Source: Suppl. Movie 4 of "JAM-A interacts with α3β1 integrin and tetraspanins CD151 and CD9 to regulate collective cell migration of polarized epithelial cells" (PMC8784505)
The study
The authors deplete JAM-A, a receptor at cell–cell contacts, in MDCKII cells (a polarized canine kidney epithelial line) and film the cells migrating singly or as a connected sheet.

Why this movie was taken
It is the knockdown half of a pair with a control movie. JAM-A shRNA is switched on with doxycycline. Cells expressing LifeAct-mCherry (red) or LifeAct-EGFP (green), both labels for filamentous actin, were mixed 1:5 and grown to confluency on collagen-I; a silicone stamp was then removed to start sheet migration, and filming began 6 h later. Left: confocal time-lapse, with areas where red and green cells overlap highlighted in yellow. Right: binary image of those overlap areas (white), used to measure cryptic lamellipodia, protrusions that extend beneath the neighbouring cell in front. Z-stacks every 3 min for about 10 h; clock printed in the left panel. Scale bar 10 µm.

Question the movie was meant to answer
How far do JAM-A-depleted cells overlap with their neighbours in a migrating sheet, compared with control cells?

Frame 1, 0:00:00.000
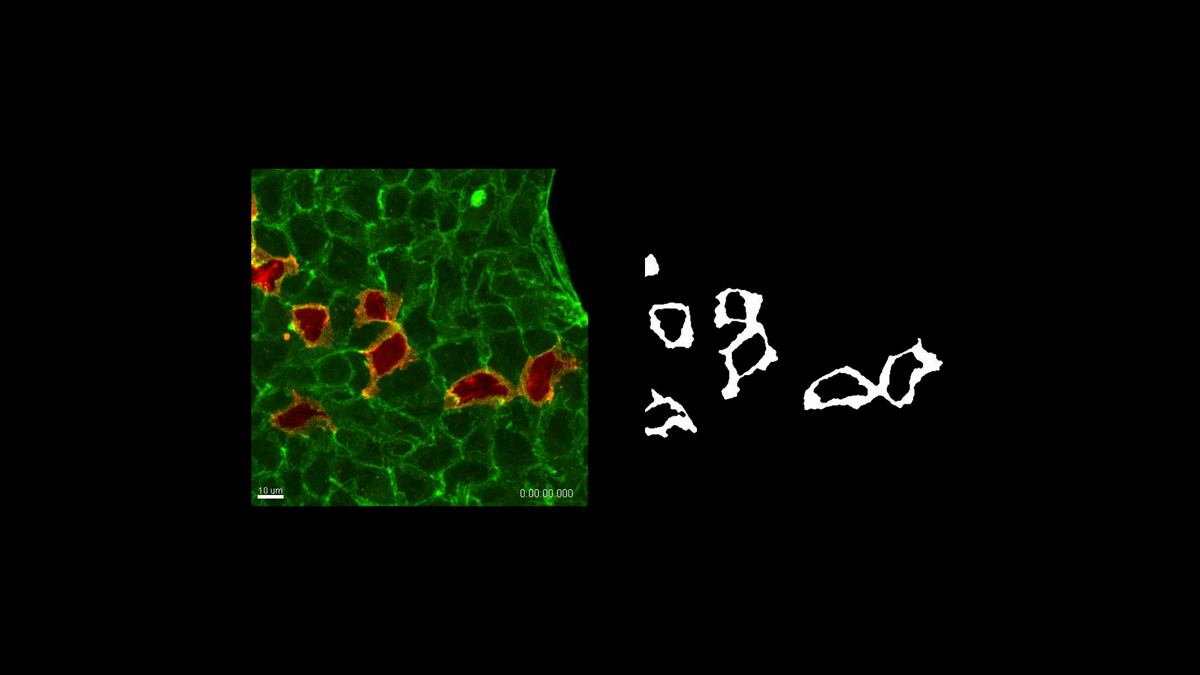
The JAM-A-depleted sheet has had six hours to start moving as a connected layer, and its cells overlap their neighbours, probably at the base, while staying in contact. In other epithelial sheets, cells extend cryptic lamellipodia at the basal cell–matrix interface, which help the sheet migrate [PMC10173786]; Arp2/3-driven actin probably pushes them over the collagen while cadherin and tight junctions hold the cells together higher up. JAM-A sits at those junctions and, in breast epithelial cells, acts through Rap1 and β1 integrin [PMC3219194], so its loss could change how far cells reach under one another.

Scattered LifeAct-mCherry cells among LifeAct-EGFP neighbours make such overlaps visible. Each mCherry cell has a non-overlapping core ringed by shared area, narrow along some sides and broadened into lobes at others. The cell nearest the gap extends a ragged lobe toward the free edge, whereas the lower of two paired cells further back has a long extension pointing mostly sideways, so overlap is not uniformly forward. The rings cannot say which cell lies underneath, and slanted side walls probably add to them. At the margin, actin bundles follow the concave edge, probably a contractile cable spanning several cells. One frame cannot show whether the lobes are advancing, and any excess needs the control movie.

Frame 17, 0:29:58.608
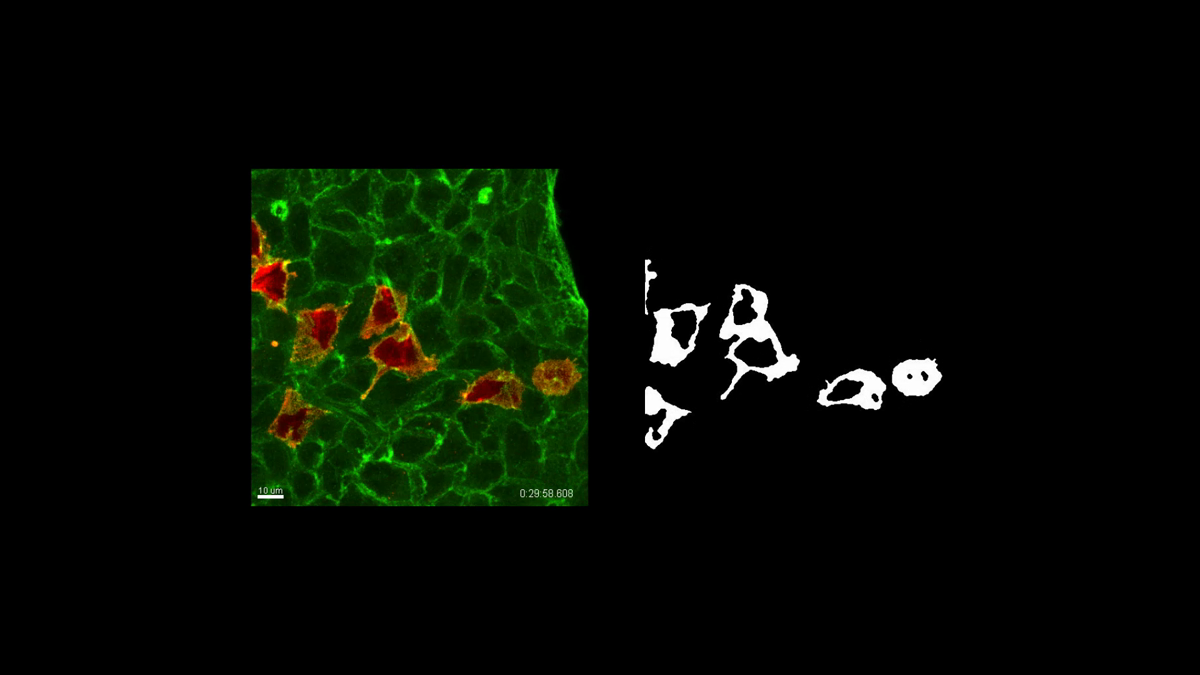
The JAM-A-depleted cells keep remodelling their overlaps within minutes, and two now look front-rear polarized. In the lower of the central pair, the overlap lobe facing the free edge grows while the body shifts forward. Its rear extension thins steadily to a strand whose tip barely moves, so I now read it as a tail still held by adhesion, not a rearward protrusion. The cell further back also shifts its core forward, but its overlap widens sharply at the rear between 24 and 30 min. That could be its own spread base or a follower crawling beneath it.

The mCherry cell nearest the gap withdraws its forward lobe and rounds up by about 15–21 min, probably entering mitosis, though extrusion is possible. Its overlap fills almost completely, probably because neighbours extend beneath the rounded body, so this area should not count as its own cryptic lamellipodium. The mCherry cell behind loses contact with it, then broadens its forward overlap. The sheet margin barely advances.

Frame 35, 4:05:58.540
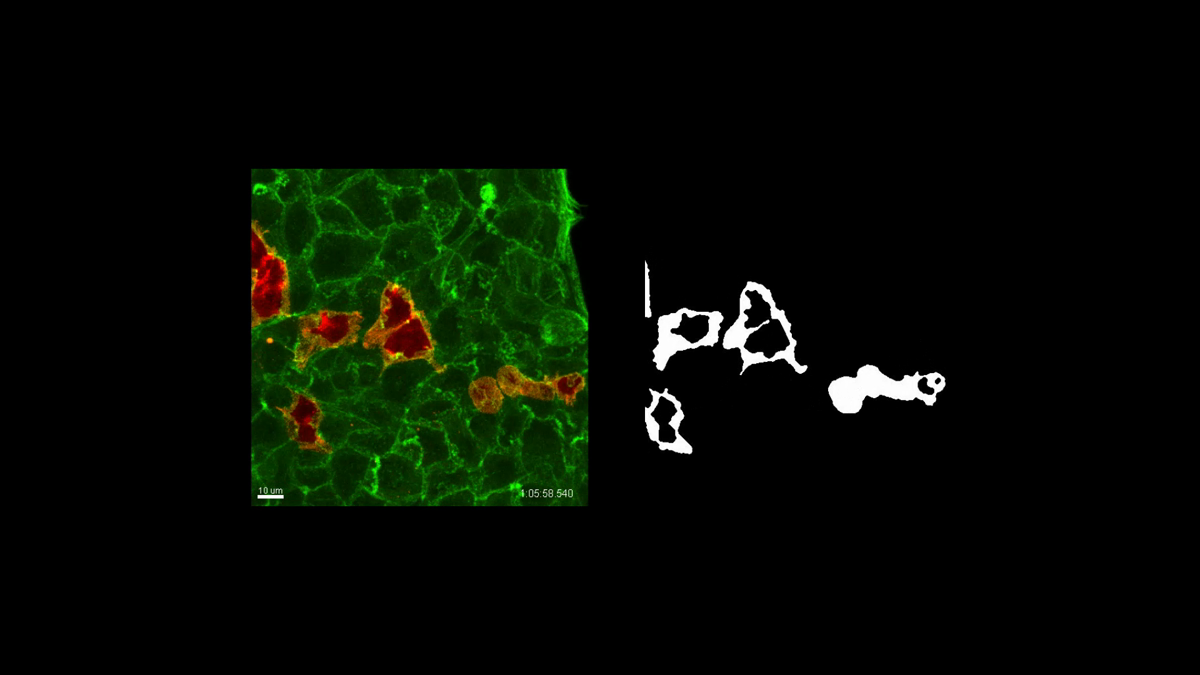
By the printed clock only 36 minutes have passed. The cell nearest the gap was in mitosis, not extruding: by 36 min it has split into two rounded daughters, and by 48–54 min they have begun to spread again, still in line. The mCherry cell behind rounds up by 42 min and is two rounded bodies by 1:06, so it has probably divided too. Overlap covers nearly all of these cells, probably because neighbours reach under the rounded bodies, so this masked area again overstates their own protrusion.

The lower central cell retracts its tail mainly after 48 min, leaving a short spike, which supports a tail held by adhesions that then give way. Its forward lobe grows until about 36–42 min and then narrows, so cryptic protrusion here is transient. The cell further back builds a forward lobe from about 54 min as its rear overlap tapers, now resembling a crawling front and trailing rear. Small actin-rich spikes appear at the margin, which advances only a few micrometres.

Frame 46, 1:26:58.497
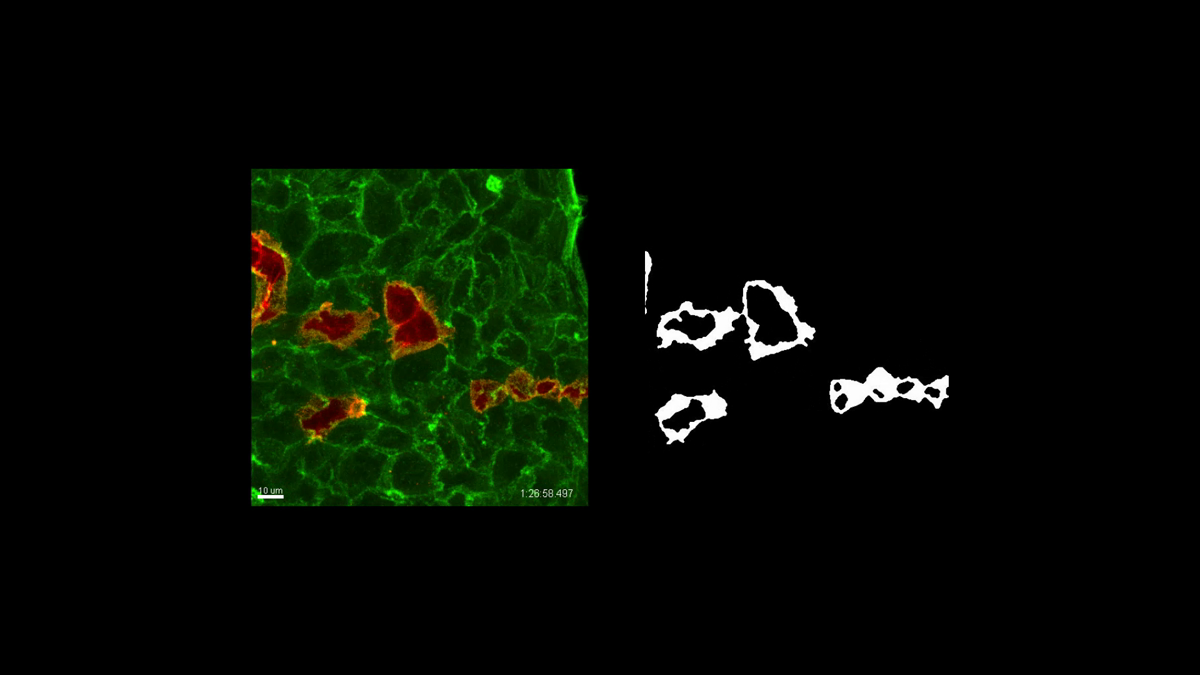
The JAM-A-depleted followers are re-aiming their basal protrusions toward the free edge. The mCherry cell furthest back in the lower group shows it best: its long side extension, which points across the direction of travel, thins to a strand while a new lobe sprouts on its forward side by about 1:12–1:15. The lobe broadens into a wide, actin-rich overlap by 1:24–1:27, as the strand is lost. This order suggests two protrusions competing, with actin assembly and new adhesions probably stabilizing the winner.

The central pair withdraws its rear lobe by about 1:18, and its earlier forward spike shortens as fresh overlap forms along the same front. The cell behind it also loses its rear corner and extends a forward tip that reaches the pair by 1:27.

Nearest the gap, the post-mitotic cells flatten into a chain of four with reappearing non-overlapping cores, supporting the second division and the view that rounding had inflated the overlap. The margin advances little, so whether this overlap is excessive still needs the control.

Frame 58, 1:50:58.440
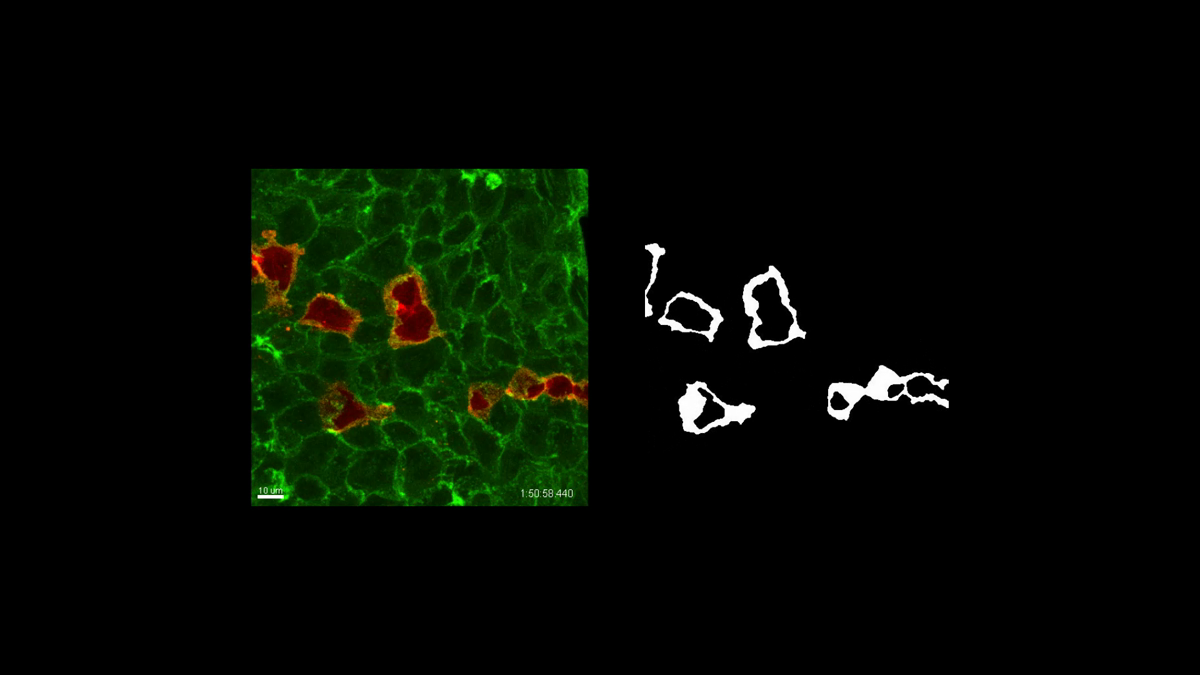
The JAM-A-depleted cells are moving forward unevenly, and overlap area and forward movement come apart. In the lower rear cell, the forward lobe lengthens fastest around 1:33–1:36. Its LifeAct-rich tip then dims by about 1:48 and the lobe narrows to a stalk, consistent with slowing actin assembly while the tip stays attached. Meanwhile the overlap behind its core widens from 1:36 into a broad fan, although its rear edge and core both move forward by about 8 µm. This fan is therefore unlikely to be a rearward protrusion. It is more likely a follower crawling beneath, or thinned cytoplasm left behind.

The cell behind the central pair pulls its forward tip off them by 1:33, and its overlap shrinks to a thin rim. The pair's forward overlap also thins.

Near the gap, the foremost daughters regain larger cores as overlap recedes, whereas the second cell from the rear stays mostly overlapped, so respreading is unequal. The margin advances several micrometres, and its bright actin bundle becomes inconspicuous.

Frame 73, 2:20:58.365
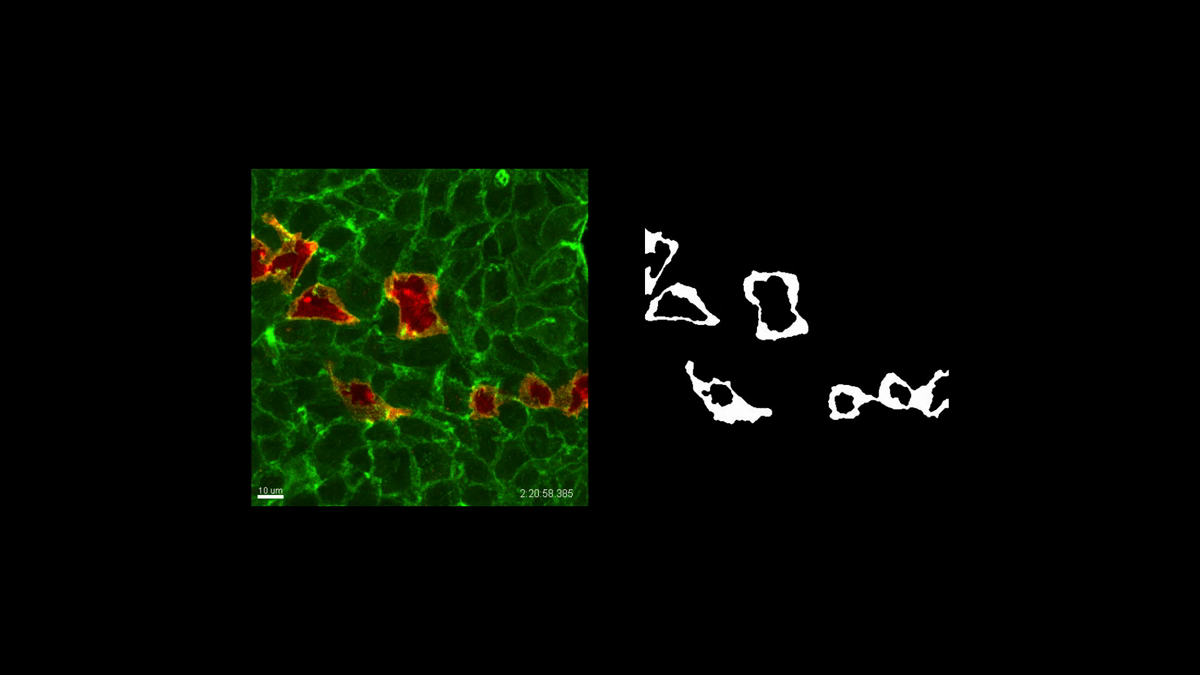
The JAM-A-depleted lower rear cell rebuilds its front and clears its broad rear overlap. Its stalled forward lobe widens around 1:57–2:00, then the tip advances roughly 5 µm by 2:06 and holds. So the stalk was a pause in protrusion. Meanwhile bright LifeAct-EGFP patches shift forward within the fan, and overlap breaks its core into small pieces. This favours a follower's actin-rich protrusion crossing it over left-behind cytoplasm. By 2:18 the fan has collapsed into a thin tail and a compact core has re-formed.

Not every follower advances: the cell behind the central pair stretches its rear base several micrometres backward while its forward tip gains nothing, as the mCherry cell behind it moves toward it. The pair's overlap bulges at the rear until about 2:12, then narrows.

Near the gap, the second daughter from the rear regains its core and the chain spaces out, linked by thin strands. The sheet nearly fills the field, and bright actin reappears at its margin.

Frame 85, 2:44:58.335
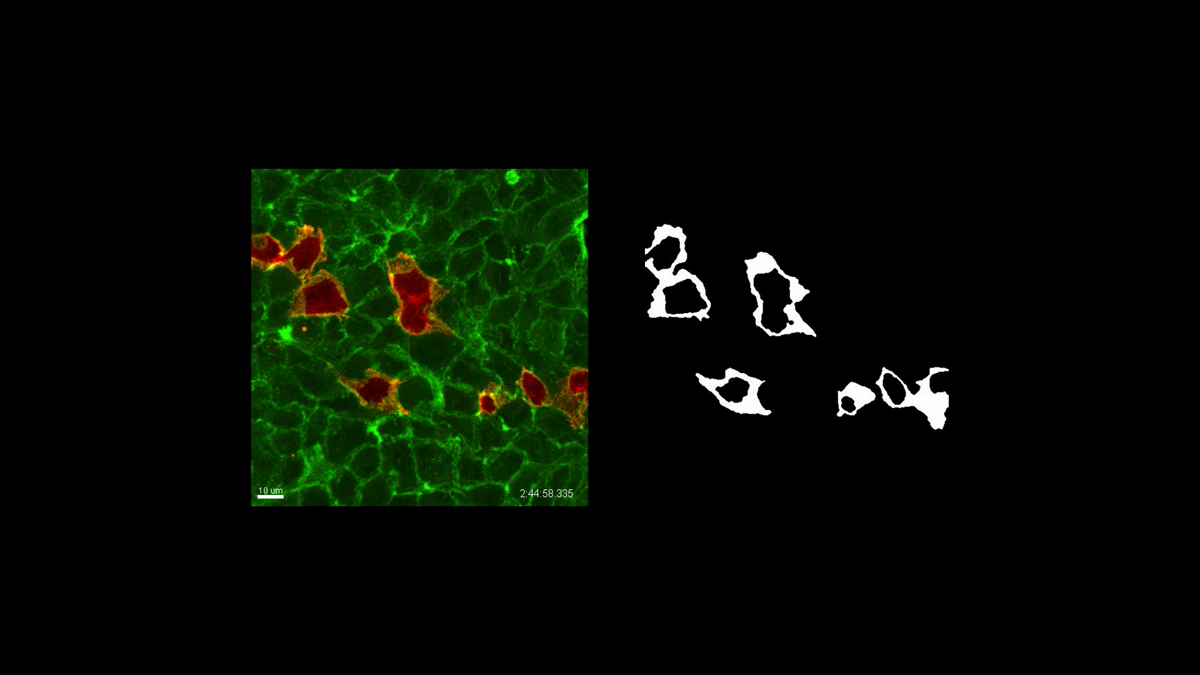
The JAM-A-depleted lower rear cell completes another advance, now with a broader front. Its tail thins to a strand by 2:42 and its outermost 6 µm drops out of the overlap by 2:45, while its core shifts about 6 µm forward. A tapered stub remains, so rear adhesions have probably released only in part. Its old forward tip holds still; instead a second front corner appears by 2:42, leaving a concave front around a rounded EGFP neighbour, which may be deflecting protrusion to its sides.

The central pair now protrudes from separate sites: each cell points a tip forward, with a notch between them, while a lateral lobe on the rear member grows several micrometres after 2:36. Overlap is therefore still not purely forward. The cell behind them loses its forward tip by 2:30, becomes more compact and joins its mCherry follower through shared overlap.

Near the gap, the strand joining the two rearmost daughters disappears by 2:24. The rearmost then gains a forward fan as its core shrinks, probably combining its own protrusion with a neighbour's incursion, since bright LifeAct-EGFP surrounds it around 2:33–2:36.

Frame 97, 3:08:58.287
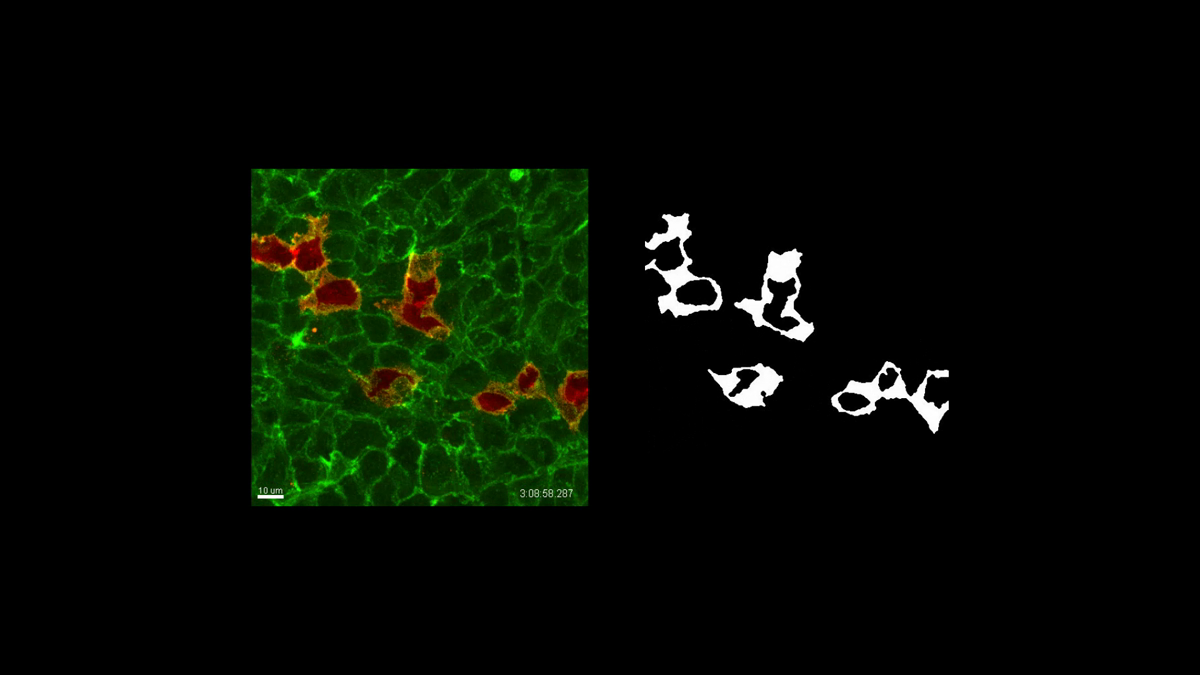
The JAM-A-depleted cells are protruding in several directions at once, so overlap is being redistributed rather than building up along one front. In the central pair, the rear member's lateral lobe, first a narrow cap, becomes a broad LifeAct-mCherry sheet about 10 µm wide and long. The same cell's forward tip is absorbed between about 2:57 and 3:00, as if its protrusive effort had turned sideways. Its partner turns its pointed front into a blunt lobe, then pushes out a rearward point after 3:00, bending the pair.

The lower rear cell fills its concave front by 3:06–3:09, and overlap cuts into its core around a rounded outline. The EGFP neighbour ahead is probably now partly stacked with it, though which cell lies beneath is unclear; this weakens my idea that the neighbour simply deflected protrusion sideways.

The cell behind the pair resumes forward movement by about 5 µm, while its mCherry follower grows a ragged lateral lobe. Near the gap, the rearmost daughter regains its core and rejoins its sister through overlap by 2:57, suggesting that the earlier incursion was transient.

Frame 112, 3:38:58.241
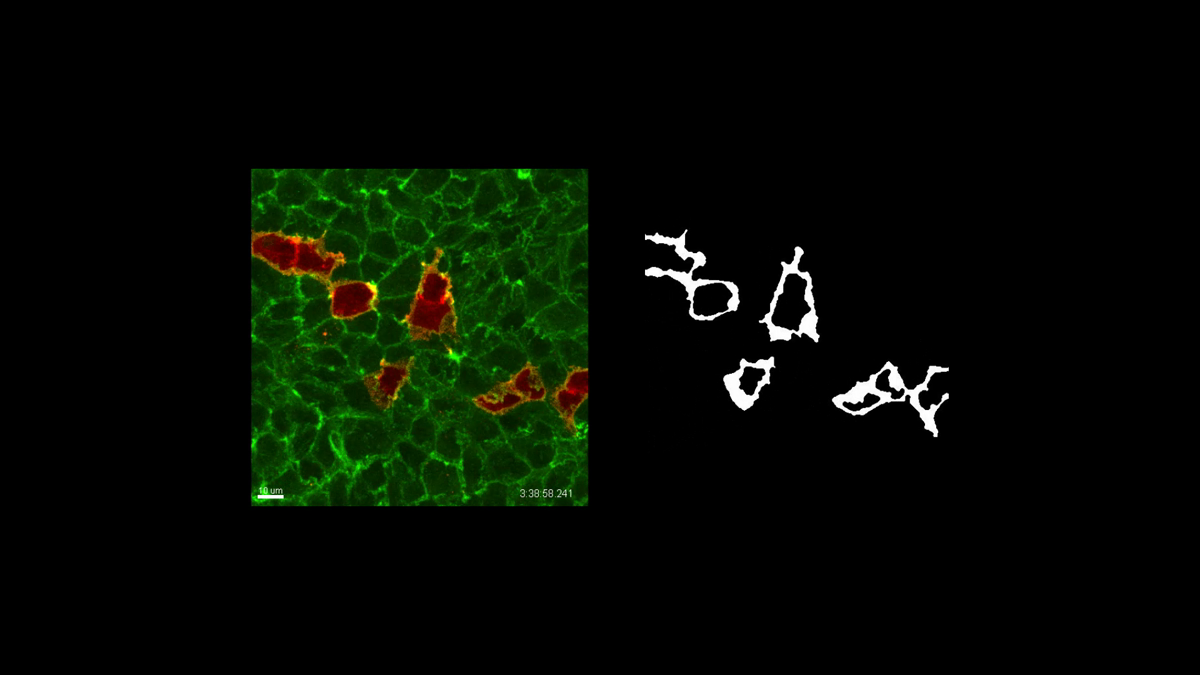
The JAM-A-depleted followers withdraw their broad overlaps and become more compact, showing that extensive overlap is reversible. In the central pair, the lateral LifeAct-mCherry sheet persists until about 3:21, then narrows to a stalk by 3:30. The rearward point first broadens, then thins to a strand reaching toward the cell behind and is lost by 3:39. Such slender remnants suggest slowing protrusion and retraction against lingering adhesions. The pair's bright shared border persists as its cores form one wedge, with overlap concentrated at the front.

The lower rear cell loses its overlap with the EGFP neighbour by 3:21, leaving a curved edge, so their apparent stacking was transient. Its remaining forward arm breaks into fingers and shortens amid bright LifeAct-EGFP, perhaps a competing neighbour protrusion.

The cell behind the pair advances about 6 µm with only a thin overlap rim, and its follower extends forward as its lateral lobe shrinks. Migration therefore does not require broad overlap. Near the gap, overlap again invades the rearmost daughter's core.

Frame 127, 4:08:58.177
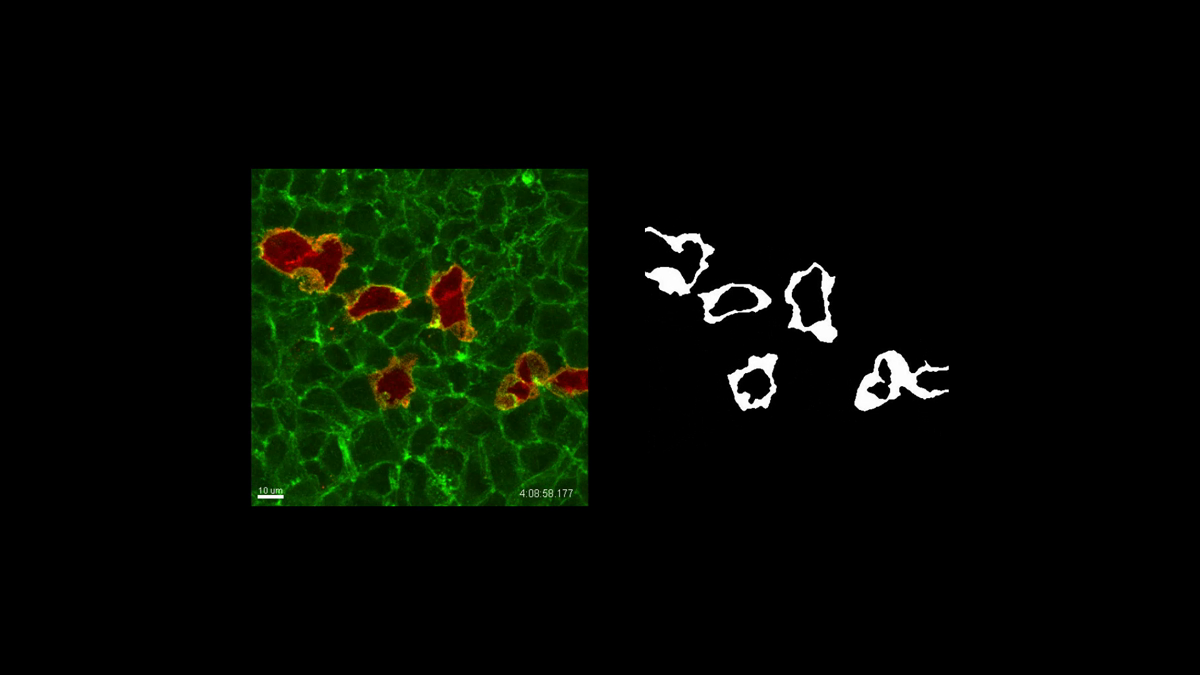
The JAM-A-depleted followers keep moving while each changes where it overlaps its neighbours. The cell behind the central pair shows this best: its core advances about 10 µm and elongates toward the gap, with a modest front lobe and trailing corner. Its thin link to the mCherry cells behind separates between 4:06 and 4:09. I treated that follower as one cell, but the bright LifeAct border shows at least two. A lateral lobe spreads from their flank after 3:51, probably their own lamellipodium.

The central pair advances about 7 µm as its lateral stalk splits into two spikes and is mostly withdrawn by 4:06, consistent with membrane released from its last adhesions. Its forward overlap shifts into one corner.

The lower rear cell barely moves, yet its core rounds and its rear overlap narrows, so overlap can change without migration. Near the gap, the rearmost daughter draws its rear up about 9 µm as its core shrinks amid broad overlap enclosing an EGFP-outlined patch, suggesting continued stacking with a neighbour.

